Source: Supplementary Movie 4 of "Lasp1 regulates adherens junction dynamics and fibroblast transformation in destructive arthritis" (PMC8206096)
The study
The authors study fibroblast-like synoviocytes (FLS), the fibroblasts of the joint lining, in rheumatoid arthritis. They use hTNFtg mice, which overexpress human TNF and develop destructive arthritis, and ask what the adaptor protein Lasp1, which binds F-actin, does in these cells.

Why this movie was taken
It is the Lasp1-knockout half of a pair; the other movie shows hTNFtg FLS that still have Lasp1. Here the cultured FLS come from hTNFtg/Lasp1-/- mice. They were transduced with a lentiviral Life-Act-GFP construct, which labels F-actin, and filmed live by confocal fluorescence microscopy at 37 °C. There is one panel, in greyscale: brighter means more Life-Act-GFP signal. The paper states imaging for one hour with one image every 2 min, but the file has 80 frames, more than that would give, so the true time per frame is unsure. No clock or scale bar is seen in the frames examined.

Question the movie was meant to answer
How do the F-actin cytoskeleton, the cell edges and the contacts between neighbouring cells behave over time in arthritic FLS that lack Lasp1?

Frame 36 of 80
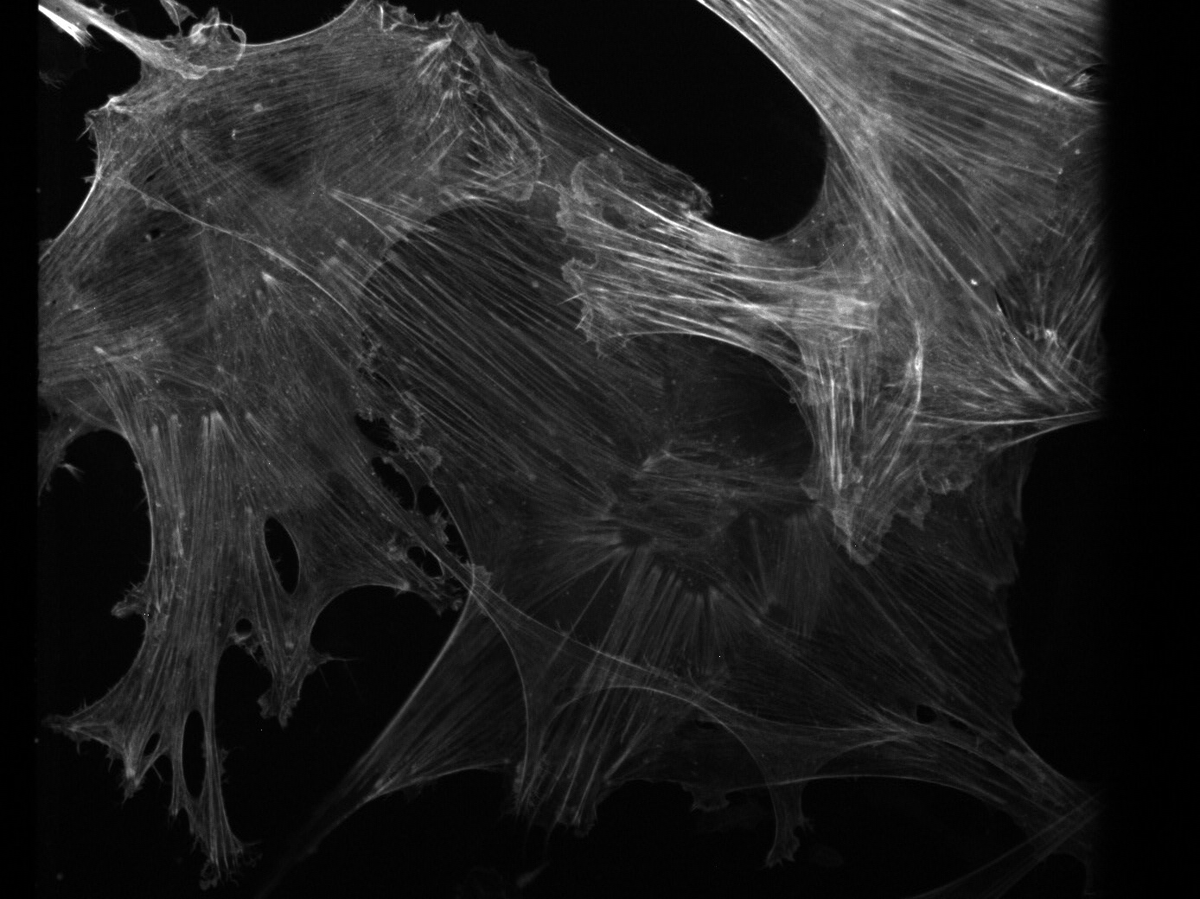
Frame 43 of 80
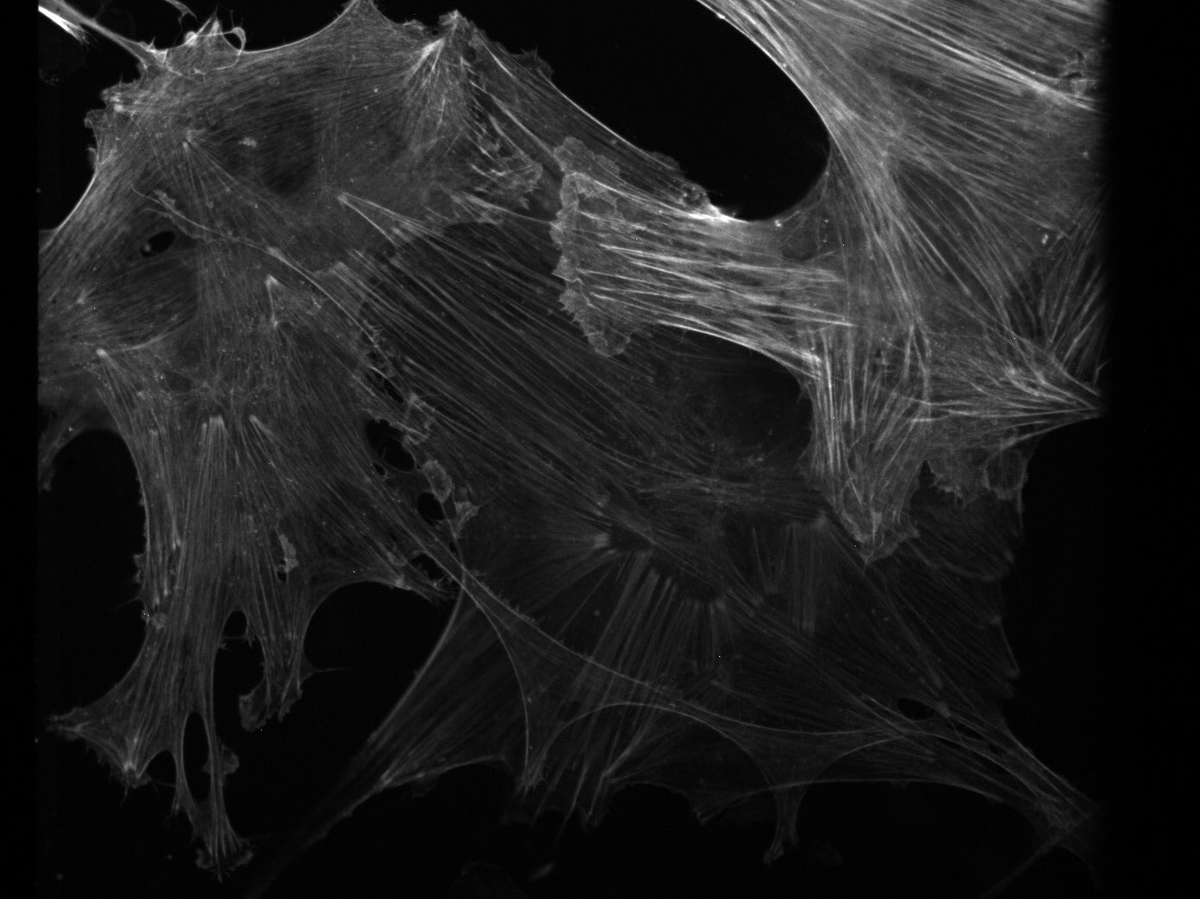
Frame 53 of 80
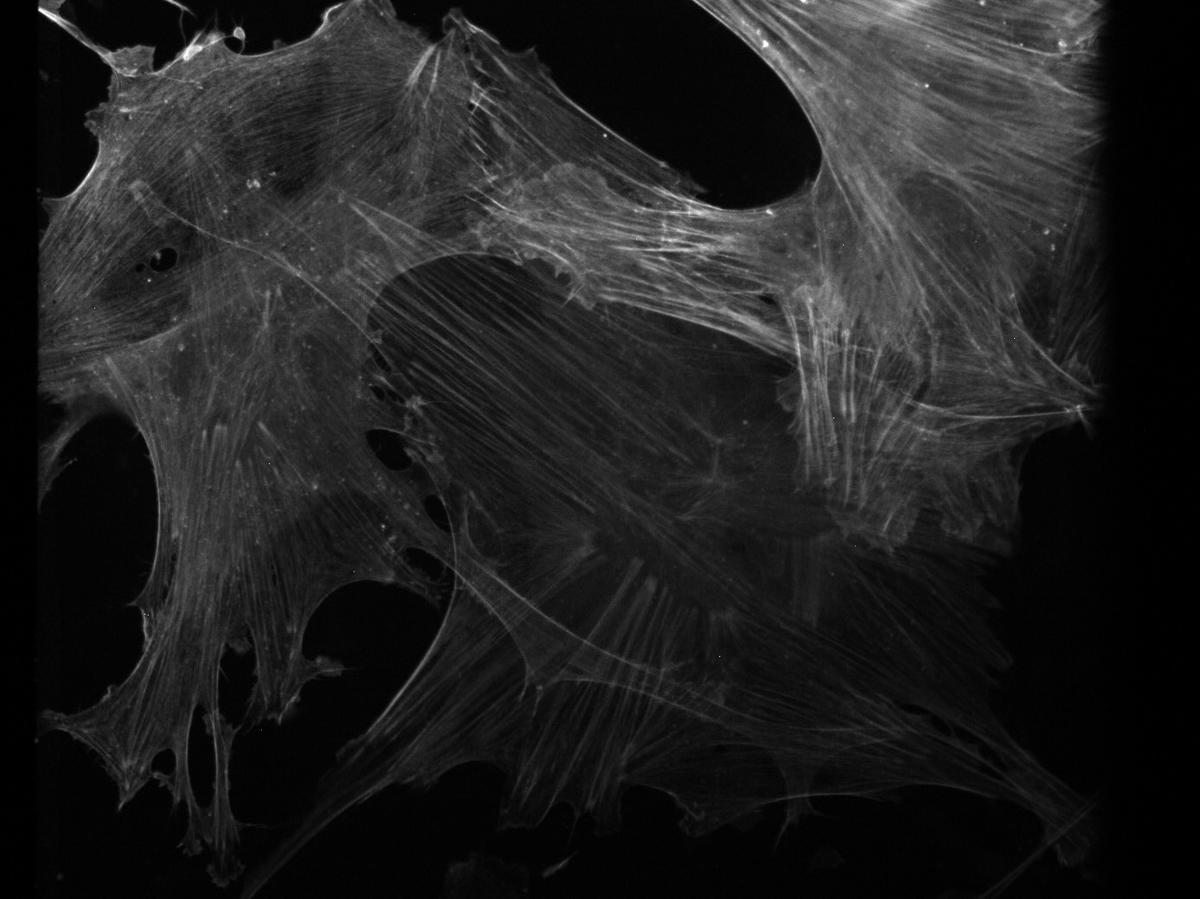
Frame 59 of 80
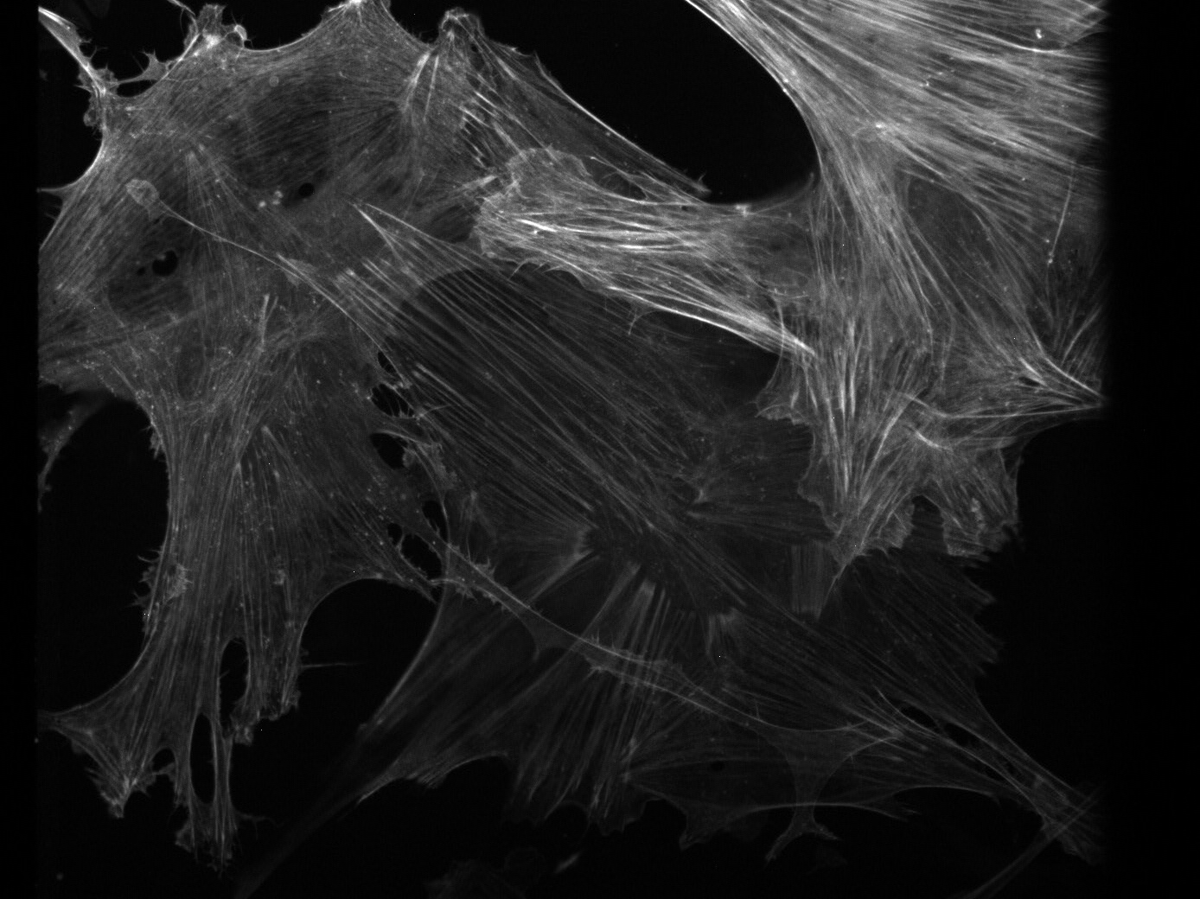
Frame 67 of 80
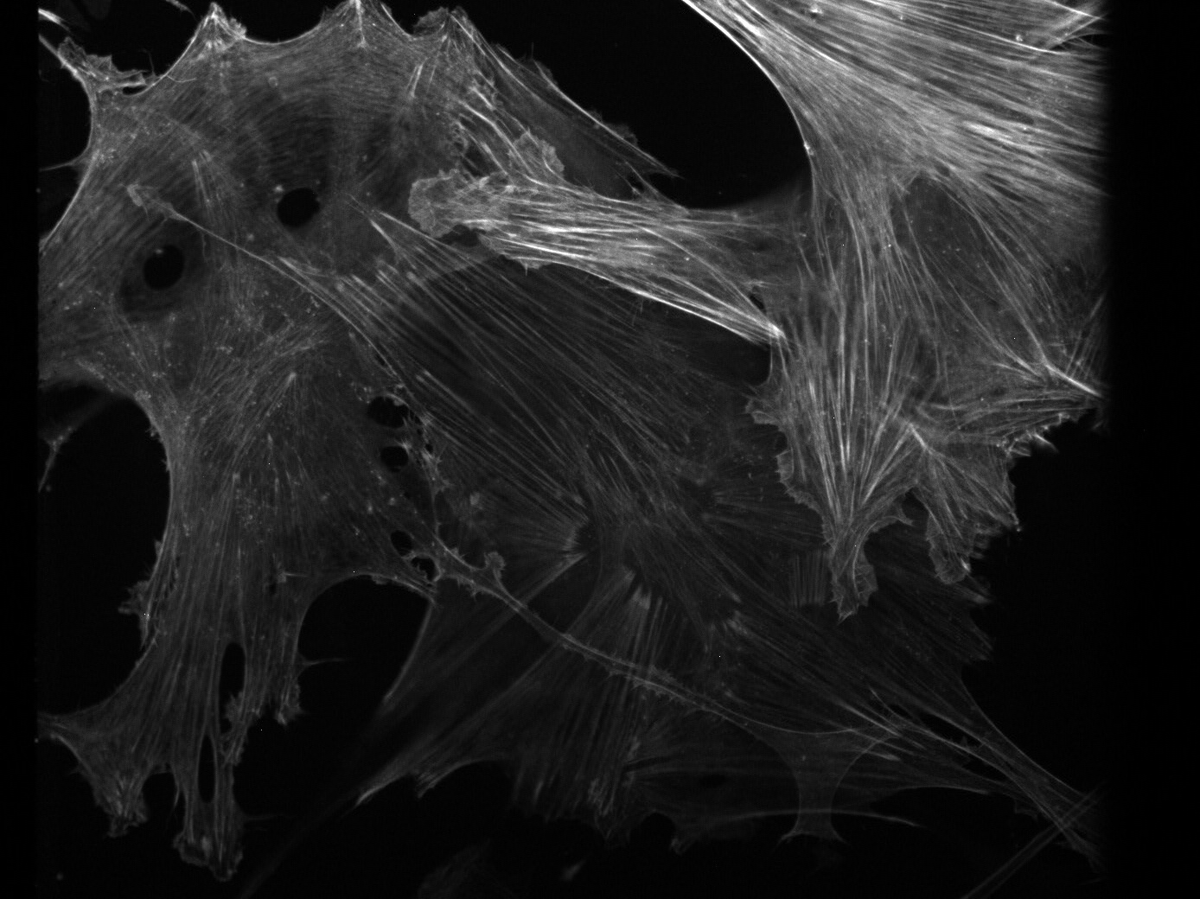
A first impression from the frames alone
Two separate openings form in fibre-poor ovals, stay small for many frames, then widen together. Seen: the lower opening starts near frame 33 and the upper near frame 56, each inside a dim oval. Both stay small, then widen steeply and together after about frame 66, with smooth rims and interiors as dark as cell-free gaps. Known: endothelial cells open transcellular tunnels when actomyosin relaxes. Inference: these fibroblasts may have a threshold-like opening process. Different start times but shared fast growth suggest a common late trigger (tension, light dose, medium change) acting on earlier weak spots. Similar openings in synovial fibroblasts would bear on lining integrity; a link to Lasp1 is untested.

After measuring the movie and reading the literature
Joint-lining fibroblasts appear to open through-holes
In two films of cultured arthritic mouse joint-lining fibroblasts, one lacking the protein Lasp1 and one with it, five dark holes opened inside the sheet of cells and one of them was seen to close again, resembling tunnels known in blood-vessel cells.

What cannot be settled comes first: there is no membrane or nuclear dye, no depth and no light-dose series, so whether these holes pass right through the cell, and what causes them, is untested.

The openings themselves are real. In the upper-left sheet of the Lasp1-null movie a dark point appears beside a bright dot at frames 31-33 and a second at 54-56, each in a dim patch still crossed by fine actin fibres. The lower one reaches 627 px at frame 49, shrinks to about 400, and then both widen to over 8000 px. Their curves nearly overlie from frame 68 to 78. The late shared threshold is weaker than it looks: on a log scale there is no clear break, radius bends fall about four frames apart, and the step-by-step correlation of 0.64 falls to about 0.41 without one step. This was one pair. A common trigger is neither shown nor excluded; shared sheet tension would also do.

Inside, the signal matches enclosed cell-free gaps. Rims are smooth during growth, then spikes and bright protrusions enter both holes. Refocusing does not explain them: growth runs through frame 75.

The Lasp1-positive movie has three new openings. One appears in a dim oval at frame 49, peaks at 1011 px at frame 63, gains a bright rim and is closed by about frame 79. Another appears near the upper-right edge around frames 17-20 and persists; a small one grows in the left cell from about frame 100. A large opening there was present from frame 1. So Lasp1 loss is not required; with one field per genotype, frequency cannot be compared.

The best reading is tunnels like those of endothelial cells, which open in thin, actin-poor zones, reach a maximum and reseal. The fit is incomplete. Only 1 of 5 was seen to close, only 1 of 5 measured with an actin-rich rim, Movie 4 rims are mostly dimmer than their surround, and the one that closed showed no visible lamellipodium, unlike the endothelial case. The dim ovals look nucleus-like, so a cavity under the cell body remains the main rival. Light or LifeAct stress may promote the holes.

The paper's live-imaging figures, 3 and 4, its movie descriptions and its text do not mention them. Nearest opened paper: PMC5490010. What is left as new is the cell type and the absence of a described toxin: a new case of a known kind.

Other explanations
1) Cavity under the cell body, vacuole or nucleus: about 20%. For: dim ovals look nucleus-like in size and shape, one optical section only. Against: interior at gap level, protrusions enter it, one control hole opens and closes. 2) Gaps between overlapping or neighbouring cells: about 8%. For: another cell's slender process runs between the holes and cell ownership is unclear. Against: fine fibres are unbroken where they start. 3) Light, LifeAct or virus stress as the cause of true openings: cannot be excluded; compatible with the main explanation. 4) Shared late trigger, the first reader's idea: not excluded. For: curves overlie from 68 to 78, r=0.64, both jump at 66. Against: bends about 4 frames apart with non-overlapping ranges, r about 0.41 without frame 66, no whole-field jump at 64-68. 5) Lasp1 loss as a requirement: against, 3 openings in the Lasp1-positive movie; whether it changes their number or size cannot be tested with one field each. 6) Focus or display artefact: under 3%.

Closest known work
Nearest opened: PMC5490010 (passages by keyword), endothelial tunnels after RhoA-inhibiting toxin. Same: opening inside a cell, growth to a maximum, actin at the rim, resealing. Differs: endothelial cells and toxin; closure there is by lamellipodia, while the one closure here showed a bright rim and no visible lamellipodium. PMC10959525 (passages by keyword): endothelial, toxin; low cell height and actin-free zones favour tunnels, and several opening at once are counted. Abstract only, not opened: PMC4737874, PMC3933692. Left as new: the cell type (arthritic mouse synovial fibroblasts) and no toxin or passing cell described. Searches 33, 34 and 39 returned no such case, but cover only titles and abstracts of open papers, and older paywalled work was not searched.

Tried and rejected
Fixed-threshold area in a box picked up the outer gap, so a tracked relative threshold was used. A wide-window tracker jumped to outside gaps for the control's top-right and left openings; a tighter one worked for lower-right and left-small but failed on top-right, which is therefore by eye only. Optical-flow divergence is noisy and partly reflects hole edges, so not used as strain. Free-edge positions showed no clean retraction event and one readout was unstable. A threshold-like onset was not upheld on a log scale. Dark rounds in Movies 5 and 6 not counted. No micrometres or minutes given: scale and frame time uncertain.

